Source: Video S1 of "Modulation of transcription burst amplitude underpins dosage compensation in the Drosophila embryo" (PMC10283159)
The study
The authors film nascent transcription of four X chromosome genes in living male and female Drosophila embryos, and use modelling to ask which features of transcription differ between the sexes and across each gene's expression domain.

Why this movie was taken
It is a representative record of the gene sog. The embryo carries one copy of sog with 24 MS2 loops inserted by CRISPR in its first intron. MCP-GFP (green) binds the loops in new RNA, so a bright green spot marks a nascent transcription site, and its intensity is proportional to the number of transcribing RNA polymerase II. His-RFP (magenta) labels nuclei. Sex was found by PCR after filming; S1 is male and S2 female, and the frames do not say which this is. Single panel, lateral view, maximum intensity projection, 40x objective, about 20 s per frame, described as nuclear cycle 14 (nc14). The printed clock runs from 0 to about 50 min. Scale bar 30 µm.

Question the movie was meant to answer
When and in which nuclei do sog transcription sites appear, and how does their brightness change over time?

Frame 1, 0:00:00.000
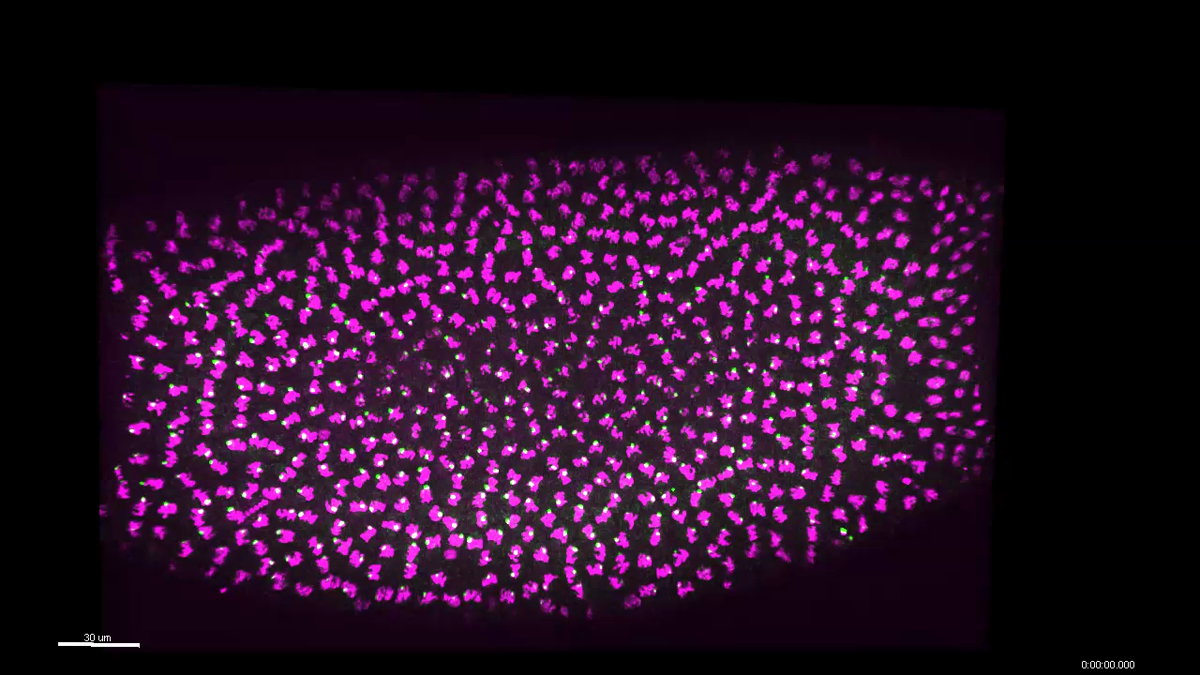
The embryo is a syncytium: its nuclei share one cytoplasm beneath the surface and divide almost together. The Dorsal gradient, with the pioneer factor Zelda, is known to activate sog in a broad ventrolateral band, and Snail later represses it in the ventral mesoderm. Sog protein inhibits Dpp signalling and so helps pattern the dorsoventral axis. Only one sog copy is tagged, so each active nucleus should show one MCP-GFP spot, whose brightness reports how many polymerases are on the gene. The experiment asks when sog starts in each nucleus, how strongly it fires, and how this varies across the domain.

At time zero the nuclei are not yet in nc14 interphase. His-RFP shows compact, ragged chromatin masses instead of smooth round nuclei, so chromosomes are condensed for mitosis. Their wide spacing suggests that this is the division ending nc13. Many masses in the middle and lower flank still carry a single spot, often at the chromatin edge, so nascent sog RNA made in the previous interphase has not yet been fully released. The upper rows and one end of the view largely lack spots, so the upper side is probably dorsal; both true poles lie outside the roughly 350 µm imaged. Condensation normally stops transcription, so these spots should vanish before nc14 expression begins afresh.

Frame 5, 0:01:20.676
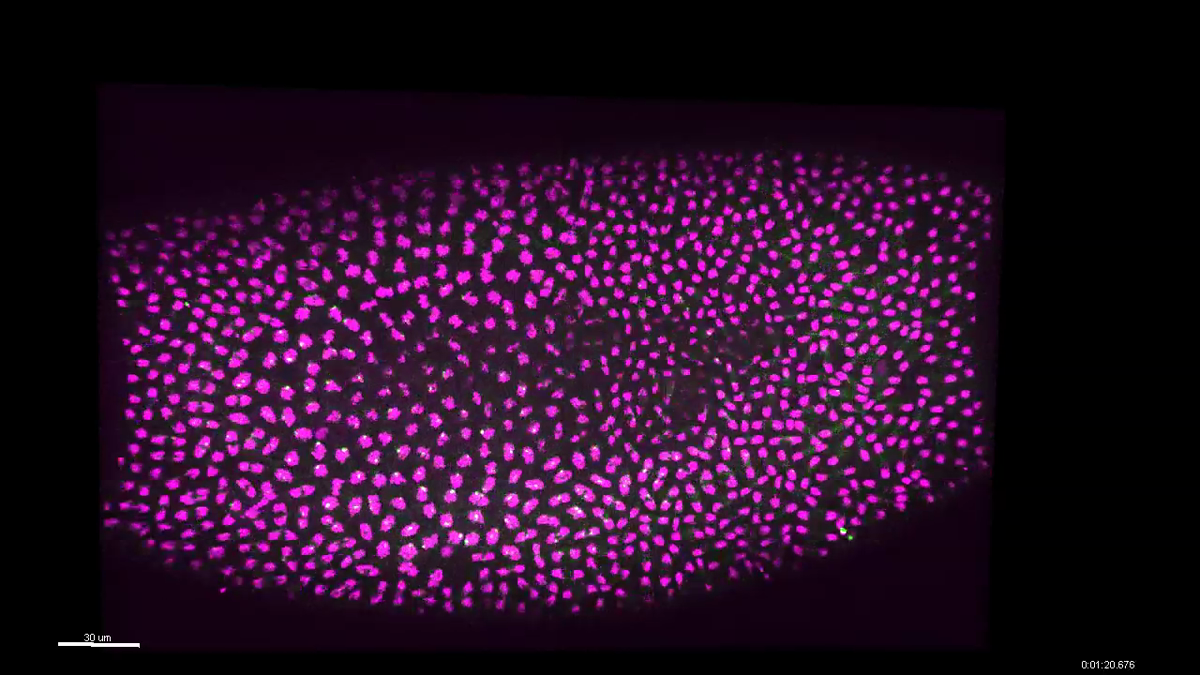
The nuclei are now dividing in waves that enter from both ends of the view and move toward the middle. At the right-hand end, sister chromatin masses separate within the first 20–40 s. By 80 s that front has crossed about half the field, at roughly 2.5 µm/s, leaving small, closely packed daughters. A second front enters from the opposite end about a minute later, while nuclei between the two still hold unseparated chromosomes. In other embryos, two such fronts move in from near the poles (PMC3813724); spreading Cdk1 activity and mechanical coupling between nuclei have both been proposed to carry them.

Sog spots are lost in the same order: the new daughters are almost all dark, and the remaining spots lie mostly in undivided nuclei, brightest in the lower middle flank. The spots fade before chromatids part, losing over half their brightness in 80 s in nuclei that are still undivided, so nascent RNA is probably released or aborted as mitosis proceeds, with no new initiation. In other work, embryonic nuclei abort nascent transcripts on entering mitosis (PMC9667882). The unchanging bright pair near the lower edge is probably not transcription. Nc14 will therefore start at slightly different times along the embryo.

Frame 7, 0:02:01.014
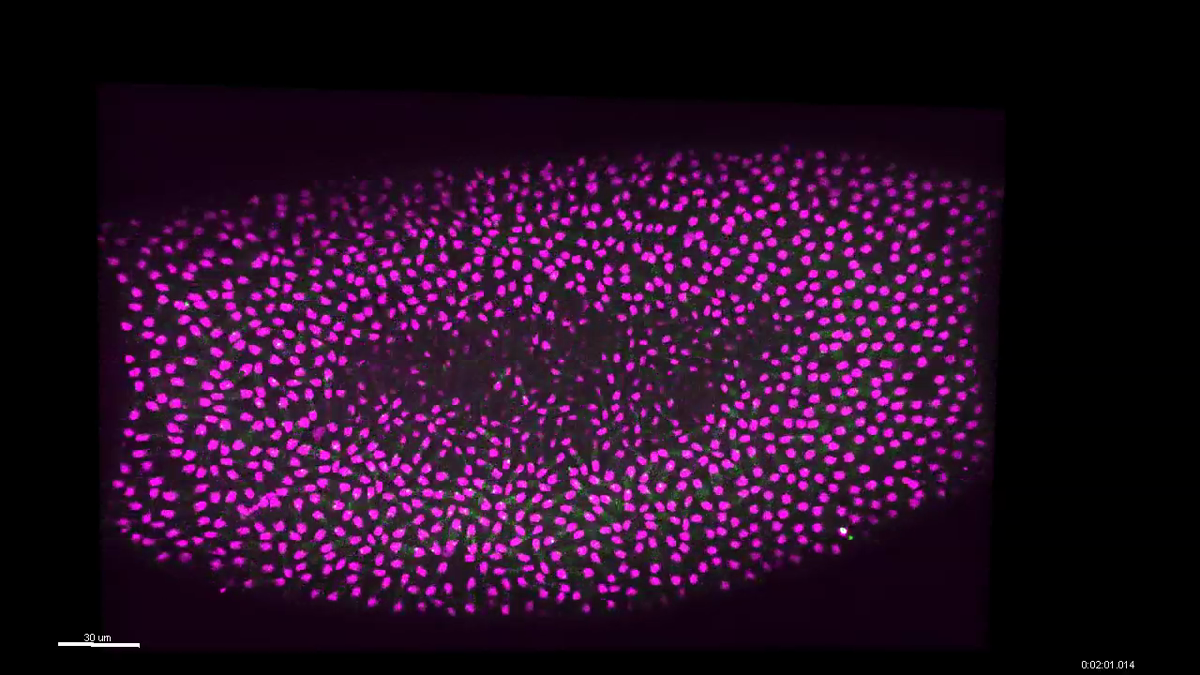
The syncytium has finished separating its chromosomes: the two mitotic waves have met, and nearly every visible nucleus is now a pair of compact daughters. By about 100 s only a few undivided masses were left, mainly in the upper middle flank, and 20 s later these had split too. The right-hand end, which divided first, is slightly ahead: its chromatin masses are rounder but no larger, while those near the meeting zone remain elongated and angular. Its daughters have probably begun rebuilding their nuclear envelopes, but decondensation is not yet evident.

Sog is now almost silent. The last bright spots in the lower middle flank faded as their nuclei divided, leaving only a few faint points, probably residual nascent RNA. Faint MCP-GFP streaks run between many sister masses there, along the former spindle, which fits protein not yet re-imported into nuclei.

The sparse central patch is probably nuclei shifted out of the imaged depth, so missing spots there cannot be read as sog being off.

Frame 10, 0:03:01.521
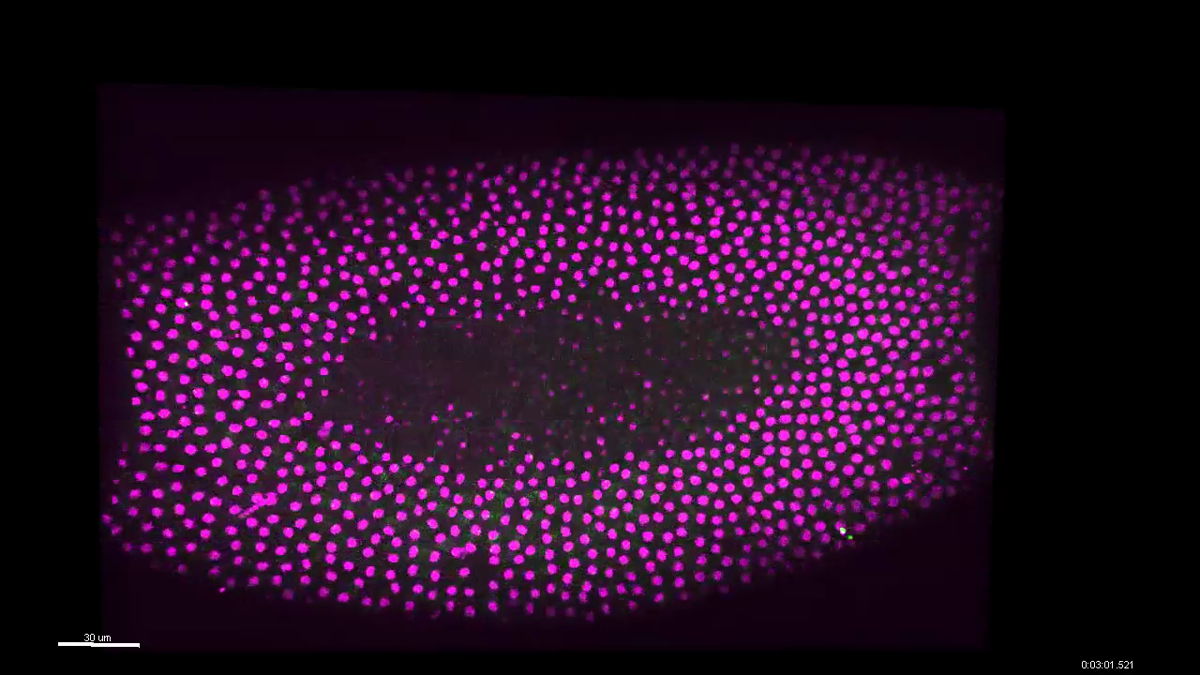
The daughter nuclei are leaving mitosis and entering nc14 interphase. In the lower middle flank, paired, angular chromatin masses round up within about 40 s and spread into an even array, so sister pairs are no longer obvious. In other syncytial embryos, microtubule asters push neighbouring nuclei apart, and they probably do so here. Chromatin is still compact, in masses a little under 4 µm across that have not measurably grown since 2 min, so decondensation has scarcely begun. The masses are now similar in size and roundness along the flank, so the earlier head start no longer shows in chromatin shape.

Sog remains off: no new set of spots appears, and the few faint points left in the lower flank are sparse. The MCP-GFP haze between daughters there weakens, as expected if re-forming nuclei import the protein, although nuclear MCP-GFP is hard to judge beneath the strong His-RFP.

The central gap becomes a larger, smooth-edged oval as nuclei dim together, supporting a shift of the nearest surface out of the imaged depth rather than nuclear loss.

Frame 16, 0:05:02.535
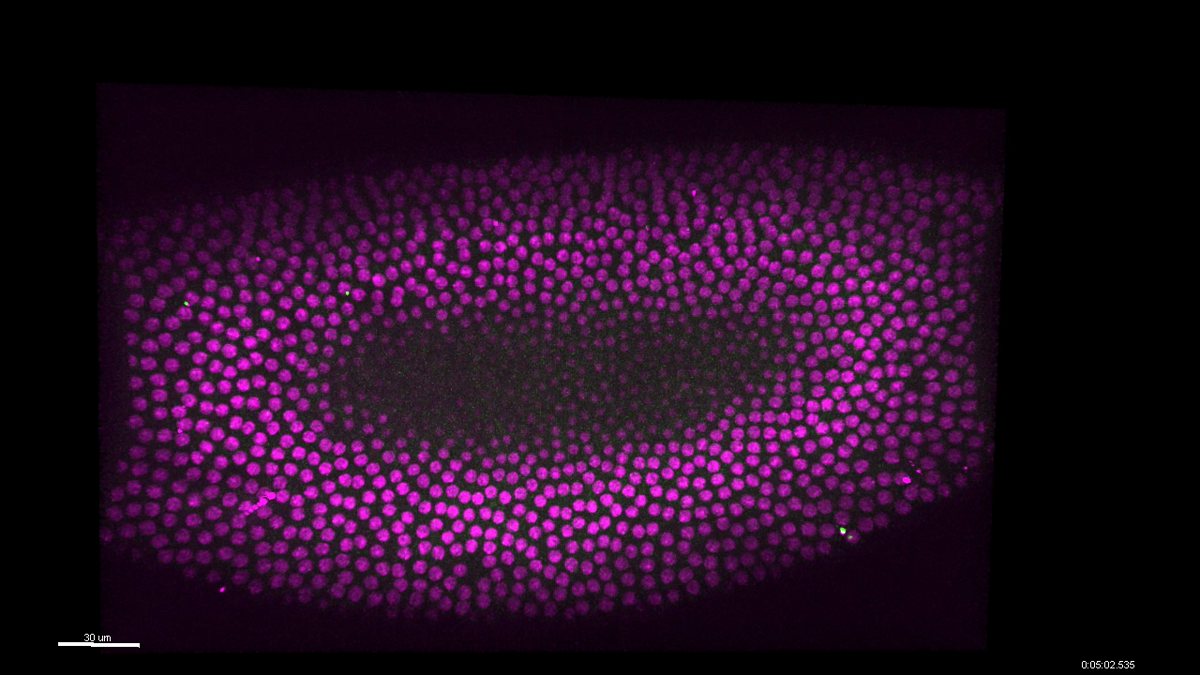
The daughter nuclei are rebuilding themselves for nc14 interphase by decondensing their chromatin, and sog has not yet clearly restarted. Over two minutes the compact masses swell steadily by about 15% in diameter, from roughly 3.6 to 4.2 µm in the lower flank, become round discs and show mottled His-RFP texture. His-RFP peaks also dim while the total stays similar, most simply because the same histone spreads through a larger volume, with probable help from nuclear import driving the swelling. The nuclei look similar along the embryo.

The lower flank, where sog fired before mitosis, has no array of MCP-GFP spots. One small point appears among the upper nuclei only in the latest frame, too isolated to call onset. About three minutes after division, the silence probably combines the time to reopen chromatin, reload activators and transcribe into the intronic loops.

Faint, regularly spaced nuclei become visible inside the central gap, further evidence that nuclei persist there.

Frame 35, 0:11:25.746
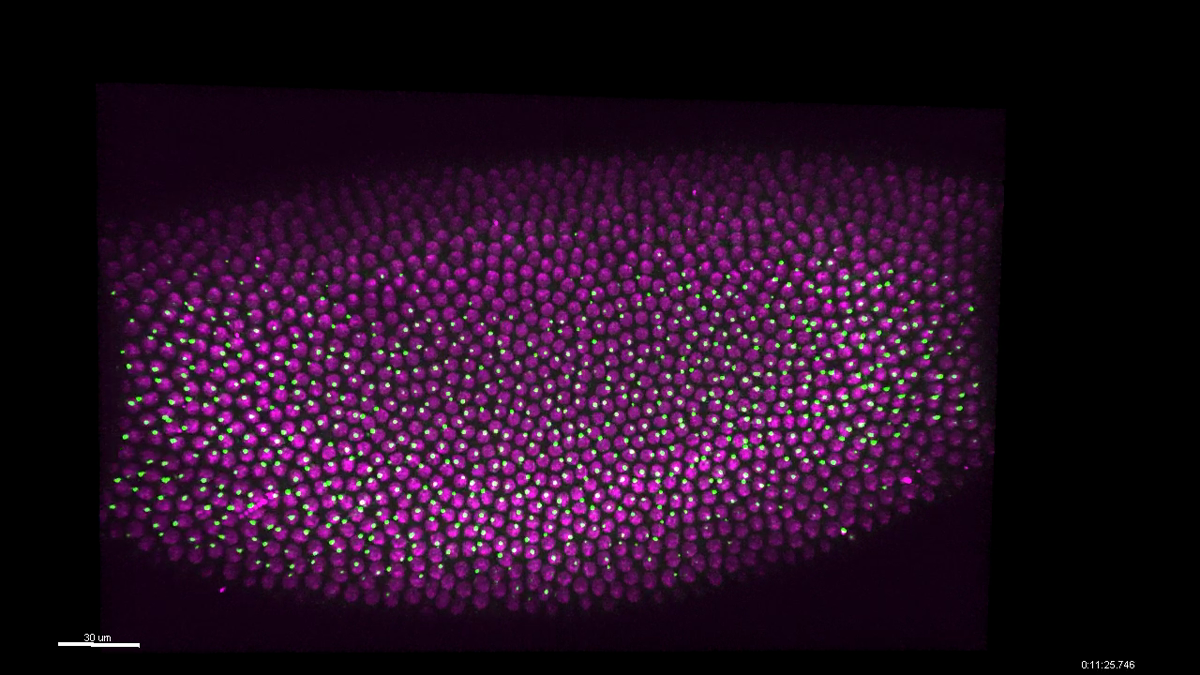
The embryo has restarted sog for nc14, and within about four minutes most nuclei across a broad flank band carry one active site. The first faint MCP-GFP spots appear at about 6.5 min at the right-hand end, which divided first; the lower middle flank and the opposite end follow roughly 40 s later. Each region therefore restarts about five to six minutes after its own division, and the lead at one end is close to its mitotic head start. An hb reporter in nc12 appeared somewhat sooner, 2.5–5 min after mitosis (PMC9667882). By 8 min spots are common in the lower flank; by about 9.5 min they reach farther up the flank, fitting earlier activation where nuclear Dorsal is probably higher.

Individual spots also brighten, as expected when polymerases load repeatedly and fill the gene. By 11 min recruitment has slowed, leaving dark rows above the band, which supports that side being dorsal. Spots are sparser along part of the lower edge, but reduced detection there prevents attributing this to Snail.

Nuclei gradually reappear in the central gap, confirming they were never lost, so late spots there may partly reflect late detection.

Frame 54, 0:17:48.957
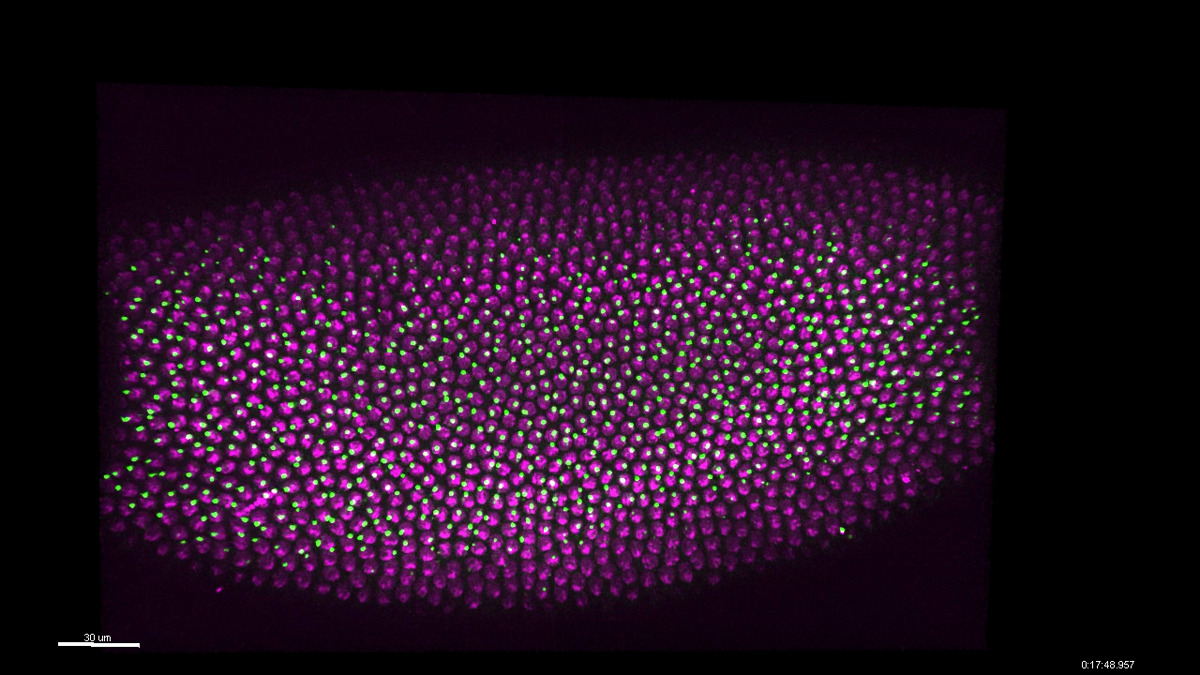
The embryo has moved from switching sog on to sustaining it: most nuclei across the flank band now hold one bright MCP-GFP spot, implying that polymerases keep loading as others finish. Sites in the middle flank brighten mainly until about 15 min and change less afterwards. The domain also spreads about one to three rows dorsally, perhaps because nuclei with less Dorsal take longer to activate sog, with Zelda aiding them.

Along the lower, probably ventral edge, several weak spots present at 11 min disappear while their nuclei stay visible, and a darker border emerges. This strengthens the case for Snail repressing sog, although reduced detection there may contribute.

His-RFP discs become slightly smaller and more uneven, many with one bright clump. This fits nuclei beginning to elongate along the apical–basal axis and heterochromatin gathering into a chromocentre, both known in nc14. No nucleus condenses for mitosis, so transcription can continue uninterrupted.

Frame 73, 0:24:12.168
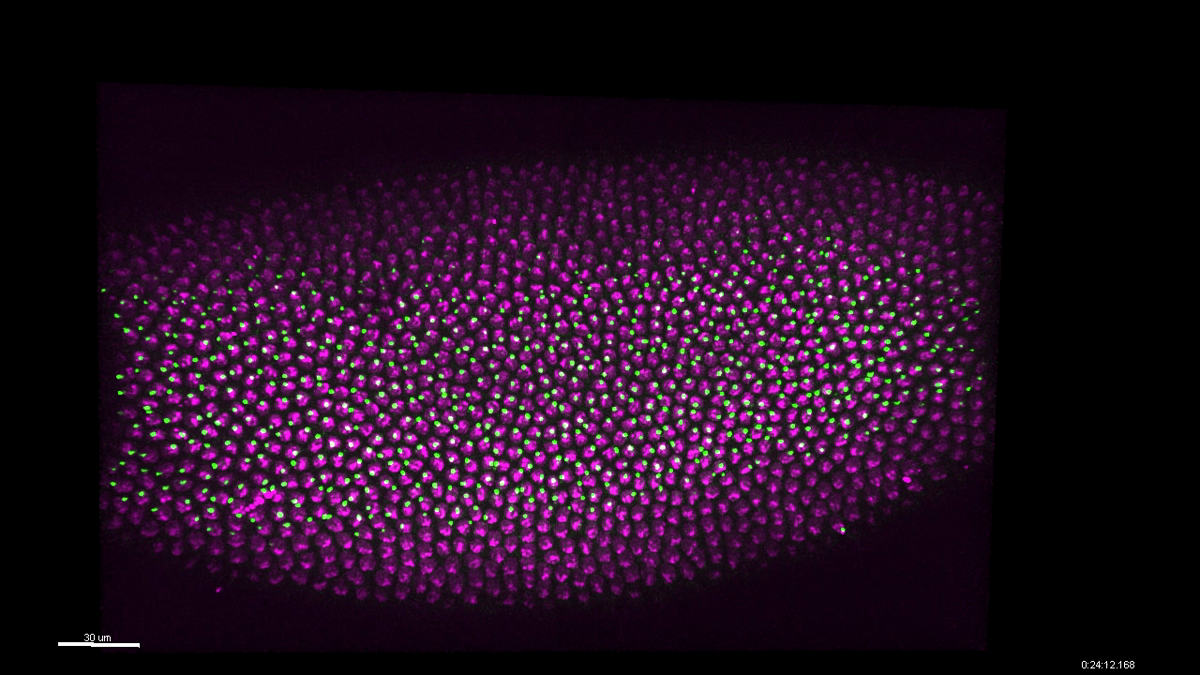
The embryo is keeping sog on across most of the flank while trimming the domain at its ventral side. MCP-GFP spots disappear over several minutes from roughly the lowest one to two rows of the band, leaving a straighter boundary. The affected nuclei stay in place and remain clearly visible in His-RFP, so loss of detection is now a weaker explanation. Snail, which represses sog directly in the presumptive mesoderm (PMC11993255), remains the likeliest cause: blocked initiation would darken each site once polymerases already on the gene finish.

In the middle flank, most nuclei still hold one spot, implying continued loading, although spots are about a tenth weaker by 24 min. Sites at the dorsal edge weaken more along the whole visible length and several vanish, so the earlier dorsal spread has stopped and begun to reverse. Weakening activation in low-Dorsal nuclei could explain this, but so could sites moving deeper as nuclei elongate.

Chromatin becomes more clumped, with brighter chromocentre-like masses, consistent with maturing nc14 nuclei.

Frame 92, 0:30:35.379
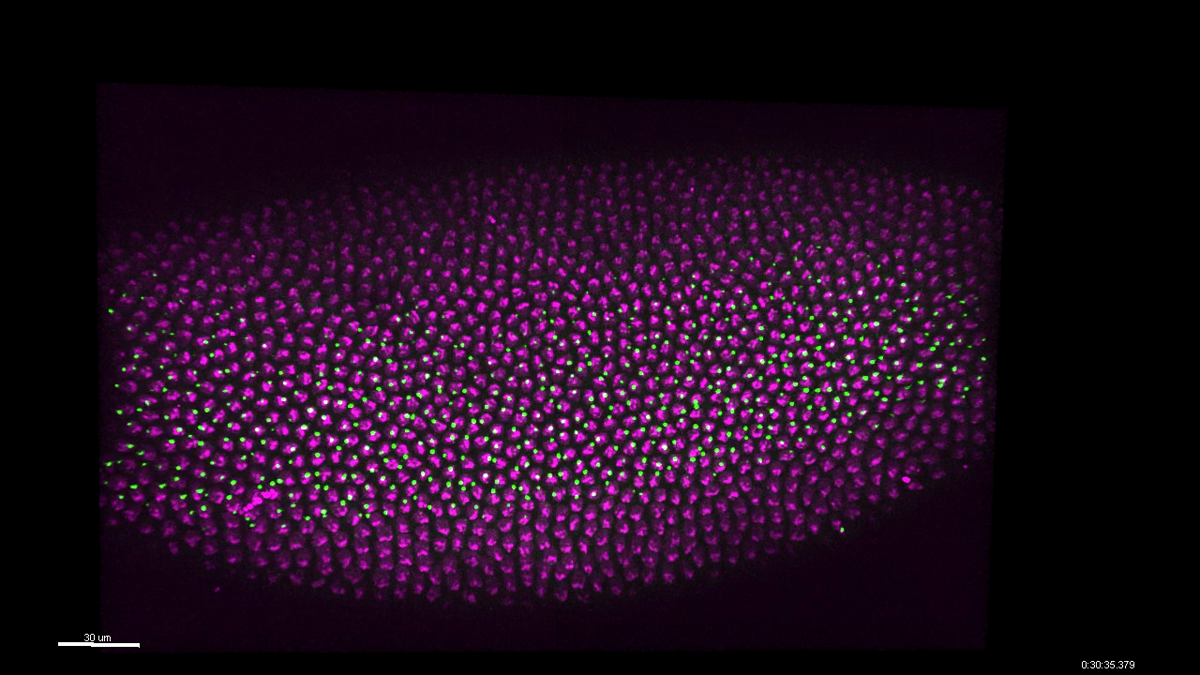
The embryo is now narrowing the sog domain from its dorsal side, while the ventral boundary has largely settled. Over six minutes, MCP-GFP spots shrink and then drop out of roughly the upper two to three rows of the band, most heavily toward the left-hand end but also across the middle and right. Sites that survive in these dorsal rows have lost nearly half their brightness or more, so sites dim before they go dark. Polymerase loading is probably falling first where Dorsal input is weakest. In other embryos an isolated sog enhancer also narrows ventrally during nc14, and Su(H) limits its width (PMC6927530), so repression is an alternative.

Lower-flank nuclei keep brighter spots, although these too are about 5–20% weaker than at 24 min. That unevenness argues against simple MCP-GFP bleaching as the whole cause. Dorsal nuclei also lose some His-RFP signal, so reduced detection at depth may exaggerate the retreat.

The nuclei keep their positions and do not condense for mitosis, so this decline is not mitotic shutdown. Their chromatin stays clumped and irregular, as expected in mid-to-late nc14.

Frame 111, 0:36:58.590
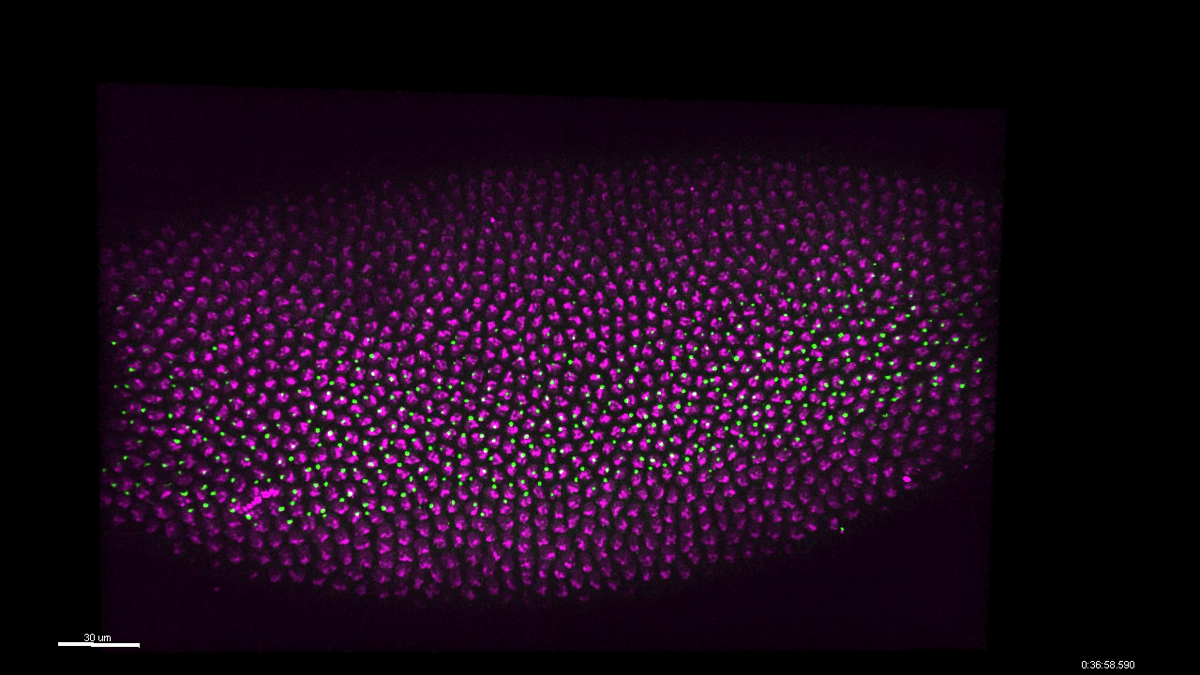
The embryo keeps narrowing the sog domain from its dorsal side, leaving the most consistent activity in a ventrolateral band. Over six minutes, MCP-GFP spots weaken and drop out of about one to two more upper rows along most of the visible length. The loss is gradual and patchy: some nuclei go dark beside active neighbours, suggesting that each gene copy stops loading polymerase on its own schedule. Toward the left-hand end this patchiness now reaches into the band itself, where fewer of the nuclei near the ventral limit remain active than farther along. Falling effective Dorsal input or stronger repression probably makes dorsal nuclei fail first, although site depth could add to the scatter.

Surviving sites in the ventral half also lose about a fifth of their brightness, so polymerase occupancy is probably declining throughout the band, with some bleaching possible. The ventral boundary hardly moves, as expected if Snail repression there is already established.

Nuclei keep their places. At the curved ventral edge, where they are seen obliquely, many look elongated, supporting apical–basal lengthening. No tissue folding is visible yet.

